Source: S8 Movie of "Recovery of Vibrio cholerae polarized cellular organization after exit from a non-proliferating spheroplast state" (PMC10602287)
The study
V. cholerae, normally a curved rod, turns into non-proliferating spherical cells with a deficient cell wall (spheroplasts) when exposed to L-arabinose. The authors make such spheroplasts by incubating cultures with 0.2% L-arabinose for 7 to 10 h, wash the sugar away, and film individual cells to study cell shape and internal organization afterwards.

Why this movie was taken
It is part of the basic description of what spheroplasts do once L-arabinose is removed, with no inhibitor added. The cells derive from strain N16961; the exact strain is not given for this movie. They are kept at 30°C in M9 minimal medium, apparently on an agarose pad. It is a single grey-scale bright-field panel, with no fluorescent marker shown. Each bright-field image is computed from a stack of 32 images taken from 1.6 µm below to 1.6 µm above the focal plane. One frame was taken every 5 min, 105 frames in all. No clock or scale bar is visible in the frames supplied.

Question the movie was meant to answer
After L-arabinose removal, does the spherical cell change in shape, size or number, and if so how, when and where on the cell?

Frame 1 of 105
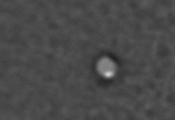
This is a single *Vibrio cholerae* cell that has lost its curved-rod form. Normally a mesh of peptidoglycan between the inner and outer membranes holds the rod against turgor. In rod-shaped bacteria generally, MreB-guided synthesis elongates the side wall, and FtsZ directs septal synthesis at mid-cell. During the 7 to 10 h in L-arabinose the wall became deficient, so internal pressure could round the cell up, and proliferation stopped.

With the sugar washed out and M9 medium supplied at 30°C, the experiment asks whether the cell can rebuild a wall, and whether a sphere, with no obvious long axis or poles, can define where to grow and divide.

At the start the cell is still a spheroplast: one compact, nearly round body, slightly longer in one direction, with no protrusion, constriction or neighbour. Its smooth, unbroken outline and retained contrast suggest it has not lysed, though they cannot prove it is viable.

The interior is not uniform, as a small bright spot sits against the envelope at one end of the slightly longer axis. Without a marker it could be a dense patch of cytoplasm, an inclusion or a lens effect of the curved cell, so calling it a pole would be premature.

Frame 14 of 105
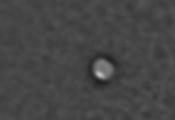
The cell is still a spheroplast after about 65 min without L-arabinose. It has neither enlarged measurably nor budded, elongated or constricted, so any wall repair has not yet produced net growth or a growth axis. A lag is plausible, since the cell probably has to restore metabolism and wall synthesis first, but bright-field cannot show either. Its intact outline and steady contrast again argue against lysis.

The interior does change. The bright spot swings back and forth along the envelope, by as much as a quarter turn within 5 min. From about 15 to 50 min a second, fainter spot lies well away from it, at 15 min almost on the opposite side of the cell, before the material ends as one short band. The slightly longer axis of the outline turns by only about 30° while the main spot swings through about 100°, which favours dense material moving inside the cell, although part of that small turn follows the spot and rotation of so round a body is hard to exclude. This mobility weakens the idea of a fixed pole or a simple lens effect. The spots could be mobile inclusions or condensed cytoplasm, and their movement could be passive diffusion, so it does not prove viability.

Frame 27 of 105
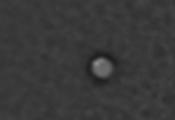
The cell is still a spheroplast at about 130 min. It shows no lasting growth, bud or constriction, so the lag has at least doubled, and any wall synthesis under way has not yet built a new axis. Its compact body again argues against lysis.

Inside, the dense material ends more than a third of the way round the envelope from where it began, but it does not travel steadily. It starts as a band, shows a weak second spot at about 85 min, and has spread along the far flank by 95 min. It then wanders back and forth there until about 120 min, compact at 100 min, split at 105 min and compact again at 120 min. At 125 min it jumps further round, and by 130 min it is fainter, perhaps because it has dispersed or moved to the upper or lower face of the cell.

While the spot is compact, the outline bulges slightly over it, then rounds up again, so this is not yet outgrowth; the spot's brightness may exaggerate the bulge. The longer axis turns partly with the spot, so some rolling of the whole cell is possible, although the changing shape and number of spots and the reversals still suggest internal rearrangement.

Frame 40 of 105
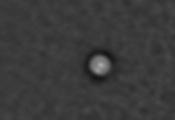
The cell remains a non-dividing spheroplast at about 195 min. It has no bud, constriction or clear gain in diameter, so any wall repair still lacks a visible growth site, and its intact body still argues against lysis.

The main change is inside. Up to about 150 min the dense material stays against the envelope, briefly with a second spot at 140 min, so its fading at 130 min was not lasting dispersal. By 160 min it lies as a band across the middle of the cell. At 175 min there are separate patches toward opposite sides, then a central streak, and finally a central spot with a weaker one nearer the edge.

The whole cell also becomes rounder in outline and brighter between 150 and 160 min. A roll that tips its longer axis toward the viewer could explain both, although a focus change could brighten it too. The later splitting and regrouping fits mobile internal material better than rotation alone, but does not show chromosome segregation or division.

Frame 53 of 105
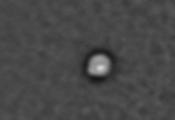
The spheroplast has begun to grow, and is now losing its round symmetry in what may be the start of outgrowth. Its projected area holds steady until about 210 min, then rises by about 12% by 230 min while the outline is still nearly circular, and by about 20% by 260 min. Net growth therefore begins before any growth axis is visible, as expected if new envelope is first added all over the sphere. A blunt corner appears on one side at 240 min, persists at 250 min and is more distinct by 260 min.

The dense material leaves the cell centre by 205 min, then stays mostly in the half of the cell where the corner later forms. By 260 min it has shifted away, yet the corner remains. Unlike the earlier passing bulge, this one is therefore not just the spot's brightness, and probably reflects a local change in the envelope.

Wall insertion concentrated there could push the envelope out, as could turgor acting on a weak patch; a roll revealing an existing asymmetry is also possible, though it would not explain the gain in area. Continued extension would favour growth. There is no constriction or division.

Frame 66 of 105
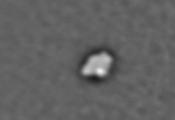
The spheroplast is now growing out, and from more than one place on its surface. Until about 290 min it becomes more angular while gaining about a tenth in area. By 305 min the earlier corner projects as a blunt lobe, and a second corner has formed roughly opposite. By 325 min both extend further, making the cell about one and a half times as long as the original sphere and nearly a third larger in area than at 260 min, so a roll alone no longer explains the corner.

The outline also curves inward between the first lobe and a third bulge containing the dense spot, whose brightness may exaggerate that bulge. Turgor acting on a soft envelope would favour a rounded surface, so lasting lobes suggest a wall stiff enough to hold shape, with new peptidoglycan probably inserted unevenly. The hollow is harder to read: bright-field shows mainly the dense cytoplasm, and in another recovering cell of this study, labelled for periplasm, a swollen periplasm lies against the cytoplasm yet is almost invisible in bright-field. A periplasmic pocket could therefore fill this hollow, but nothing here reports it. In rod-shaped bacteria, MreB tends to avoid the outward-curved poles (PMC6052060), which could reinforce uneven shapes. The hollow is one-sided, so it does not show division.

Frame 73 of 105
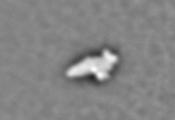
The recovering cell has shifted from shape change to rapid directional growth and is turning into a branched cell. Between 325 and 360 min its total length increases by about 60%, mostly through the first lobe, which lengthens faster after about 335 min into a narrow, tapered arm. The opposite end advances less and forks into two short points, while the bulge with the dense spot becomes a distinct stub.

The projected area rises by a similar proportion, about 55%, so this is real growth, though the main body also narrows and may supply some of the volume. The arm's narrow form suggests that rod-like wall synthesis, probably MreB-guided, has resumed there. In *Bacillus subtilis*, round cells likewise regain rod form locally, by fast-growing rods that emerge from small bulges with oriented MreB motion (PMC5854468), and wall-less *E. coli* giant protoplasts can form three or more poles as they recover (PMC6463199). The several projections here could similarly be sites competing to become poles.

The dense material stretches along the deepening hollow, then resolves into two spots, one entering the stub. Without a DNA marker this cannot be called chromosome segregation, and no division is visible.

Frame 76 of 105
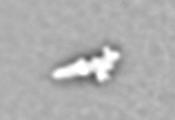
The cell keeps putting most of its growth into the long arm, and a waist now forms between that arm and the branched body. From 360 to 375 min the arm tip advances steadily, lengthening the whole cell by roughly 30%, while the stub stays almost in place and the forked end gains little. The arm is probably now being extended by rod-like side-wall synthesis.

A faint notch appears opposite the old hollow at 365 min and deepens by 375 min, so the once one-sided indentation now narrows the cell from both sides. An FtsZ-directed septum could produce this, but so could bulging or uneven wall growth on either side of a non-growing zone. The two parts remain connected, so this is a possible division site, not division.

The two dense spots move apart, one toward the arm's base and one staying in the stub, until overall brightening obscures them at 375 min. Chromosome separation is possible, but unmarked spots cannot show it.

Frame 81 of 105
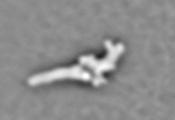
The cell has probably divided, and unequally: one rod-like daughter and one branched daughter that keeps the forked end and the stub. The waist keeps narrowing until 385 min. By 390 min the arm's base has abruptly swung and slipped beside the body, and a gap separates them, widening by 400 min. Such independent movement strengthens the case that the waist was a division site, probably cut by an FtsZ-directed septum. Growth pushing on a last wall link could explain the sudden slip, though bright-field cannot exclude a thin residual connection.

The rod daughter lengthens by about two-thirds over these 25 min and loses its tapered shape, becoming nearly even in width and gently curved. This suggests side-wall synthesis has restored rod form there. The branched daughter grows too, mostly at its forked end, but retains the irregular shape inherited from outgrowth.

A bright spot is again visible at the rod's new end; whether DNA reached both daughters remains unknown.

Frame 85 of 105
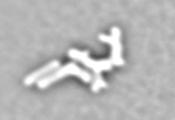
The rod lineage is now proliferating: the rod daughter divides again, about 30 min after separating from the branched cell. It lengthens by roughly a third between 400 and 415 min, mainly outward. By 420 min it has become two cells lying side by side, one short and straight, the other longer and bent. The outer cell has slipped back along its sister, which suggests the septum was finished and growth pressure buckled the pair.

The bent cell inherits the inner part, formed near the old spheroplast body, while the straight one comes from newer arm. Shape therefore seems to improve as new side wall is built and divided away from the irregular wall.

The branched daughter also grows, but at several tips: the forked arm and the opposite end both lengthen. Its small stub now joins the body by a thin, faint neck, perhaps an early constriction. The bright spot at the rod's new end moved inward by 405 min; strong brightening at 420 min hides the interior, so DNA inheritance remains unknown.

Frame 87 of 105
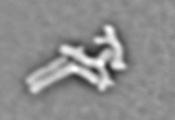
The branched daughter has now probably divided too, giving a third separation in the lineage and four cells by 430 min. At 420 min a notch marks the joint between its forked arm and the body. By 425 min the arm has tilted, and by 430 min a gap opens at its base while the body's freed end has swung up beside it. As in the first split, slow narrowing ends in a sudden slip, which fits septum completion releasing growth stress, though the two still touch and a thin link cannot be excluded. Division can therefore proceed in irregular cells, and it sheds branches as separate cells; the forked cell still carries its side branch and flared base.

The stub's neck is now thicker and as bright as its surroundings, so my suggestion of an early constriction there is weakened.

Both rods lengthen, the straight one by roughly a tenth and the bent one by about a quarter or more, and slide until their outer ends nearly align. The bent one keeps its kink, consistent with inherited wall being remodelled slowly.

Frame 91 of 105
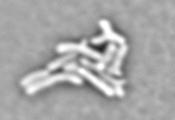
Division now spreads through the lineage, with three more probable separations taking the four cells to seven by 450 min. The straight rod splits first: a break near its middle at 435 min becomes a clear offset by 445 min. The bent rod follows, its outer half slipping beneath the inner half between 440 and 445 min. Because these splits come only 15 to 25 min after the rods formed, without a doubling in length, overlong cells are probably working through delayed divisions.

At 445 min the branched body's long arm also slips free, carrying the small stub; by 450 min its overlap with a short piece still attached to the branch junction is clear. That junction cell remains branched, so division is sorting more regular rod segments from persistent irregular wall. The forked cell sharpens into a bend above its flared base, perhaps another division site or compression by growing neighbours. FtsZ-directed septation remains the likely mechanism, although thin links cannot be excluded.

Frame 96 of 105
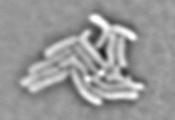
The lineage is now multiplying mainly as rods, with about five more probable separations bringing seven cells to roughly twelve by 475 min, though crowding makes the count uncertain. The forked cell divides at its bend by 460 min: its outer arm becomes a free tip and the shaft drops away as a rod. This favours a division site over simple compression there. By 475 min that rod has also parted from the flared base, leaving the irregular piece behind.

One long rod breaks near its middle by about 460 min. Its lower neighbour kinks sharply, then its outer half swings free between 470 and 475 min. The stub-bearing arm folds and appears to split beside the stub by 475 min, so the stub passes to one daughter.

Daughters keep lengthening as they slide past one another, consistent with resumed side-wall synthesis and septation. The Y-shaped cell persists, so inherited irregularities are segregated rather than quickly erased. Two compact bright spots also persist, one at the end of a daughter from the bent rod and one at the old branch junction. Both were already there at 445 to 450 min and move little, so they look like lasting dense material passed to particular cells, although a pole tilted by crowding could look similar.

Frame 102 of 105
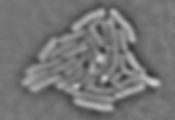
The lineage is now growing as a compact microcolony of mostly rod-shaped cells, with at least five more probable separations by 505 min. The curved rod at the lower edge bends into a hook, then its outer half slips free by about 490 min and straightens. Its neighbour nearer the tapered tip kinks and divides at about the same time. One rod on the upper flank and another on the opposite flank split by about 500 min. These cells now repeat growth and division, as expected if side-wall synthesis and septation have both recovered.

The Y-shaped cell also comes apart. A notch cuts off its free outer arm by 480 min, and its other long arm swings down to cap the colony's apex, standing clear as a gently curved rod by 500 min. Its side branch was probably left beneath, but packing hides that joint. Branching thus seems to be resolved by division at the junction as well as by shedding rods from the arms. Other branched outlines remain near the tapered tip.

Elongating cells rotate into line and close most gaps between them, including the large one beside the formerly free tip. A new bright spot appears in the crowded interior at 495 min and persists alongside the two older ones. It may be a rod tilted upright by compression, as occurs in *V. cholerae* biofilms (PMC8599862), although dense material remains possible. The final dimming includes the background, so it does not indicate lysis.

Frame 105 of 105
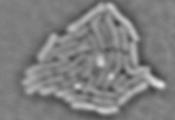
The recovered lineage is still growing and dividing as a packed microcolony, with several more probable separations by 520 min. Beside the tapered tip, a rod breaks free of a hooked cell between 505 and 510 min and swings into line along the edge, so part of the branched outline there was a cell not yet separated. The rod at the lower edge lengthens, then shows an offset break by 515 min that widens by 520 min. A row of dark breaks also crosses parallel inner rods, suggesting nearly synchronous divisions. One upper-edge rod lengthens by about a fifth in 15 min.

Growth closes most gaps and drives the lower flank to fold inward at about 515 min, turning one straight edge into a row of cell ends. The central bright spot elongates, favouring a tilted rod without proving it.

Overall, one spheroplast kept its near-spherical form for about four hours, grew out at several sites, and regained rod form through successive divisions. The hooked cell shows that some irregularity persists.

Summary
After L-arabinose removal, this spheroplast recovers in three phases. From 0 to about 210 min it stays nearly round, without growth or division, while dense material moves inside it. This lag probably reflects restoration of metabolism and wall synthesis.

Growth starts while the cell is still round: its area is about 12% larger by 230 min, before a blunt corner appears at 240 min. By 305–325 min lobes project from several places, and their persistence suggests a wall stiff enough to hold shape. From about 335 min one lobe extends into a narrow arm, making a branched cell. MreB-guided side-wall synthesis has probably resumed here: in another movie of this study, a spheroplast kept with the MreB inhibitor A22 stays a swollen body and makes no rod.

A waist forms by 375 min and the first probable separation follows by 390 min, likely through FtsZ-directed septation. Further divisions give about four cells by 430 min, seven by 450 min and twelve by 475 min. Divisions cut rod segments away from irregular wall, and a packed colony of mostly rods is growing at 520 min, with some irregular outlines remaining. The molecular steps are inferred, since nothing is labelled.

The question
Yes: shape, size and number all change, and for this one cell the movie answers clearly. The cell is near-spherical in frame 1, begins to enlarge around frames 43–47 (210–230 min) and loses symmetry around frames 49–53 (240–260 min). Frames 62–76 show growth from several surface sites, dominated by one arm. Division first occurs at the waist between arm and branched body (frames 76–81), then repeatedly along arms and rods (frames 85–105).

The answer is partial on mechanism, because wall, FtsZ and DNA are unseen, and late cell counts are uncertain through crowding. In this study's *ftsZ84* movie at 42°C, a spheroplast still makes branches and long, apparently undivided filaments, so FtsZ is probably needed for the cuts but not for regaining rod width. One cell cannot show how often spheroplasts recover; in the few sister movies examined, the round stage lasted from roughly two to five hours.

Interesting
1. Growth accelerates, then division overtakes it. Area rises about 1.5-fold from 205 to 325 min, then doubles in the next 50 min as the arm forms. From 375 to 450 min one cell becomes about seven, while area increases only about threefold. Growth may outpace division during outgrowth, leaving delayed divisions to catch up. Moderately sure, as brightness distorts area; test with a membrane dye and FtsZ-GFP.

2. Irregular wall seems to be inherited rather than quickly erased. The arm yields rods, while the branched body passes forks and kinks to particular descendants. Old, slowly remodelled peptidoglycan could preserve these shapes. Fairly sure of the pattern, less of the cause; test by pulse-chase with fluorescent D-amino acids.

3. Dense material roams the spheroplast, splits and regroups, then lies near the hollow and enters the stub. Two compact spots can then be followed from about 410 min to the end, one in a rod descended from the arm and one near the old branched body. Such persistence favours a lasting inclusion over passing condensation, though tilted or overlapping cells could mimic it late; any link to outgrowth is speculative. Test with DNA, polyphosphate and polar markers across many cells.

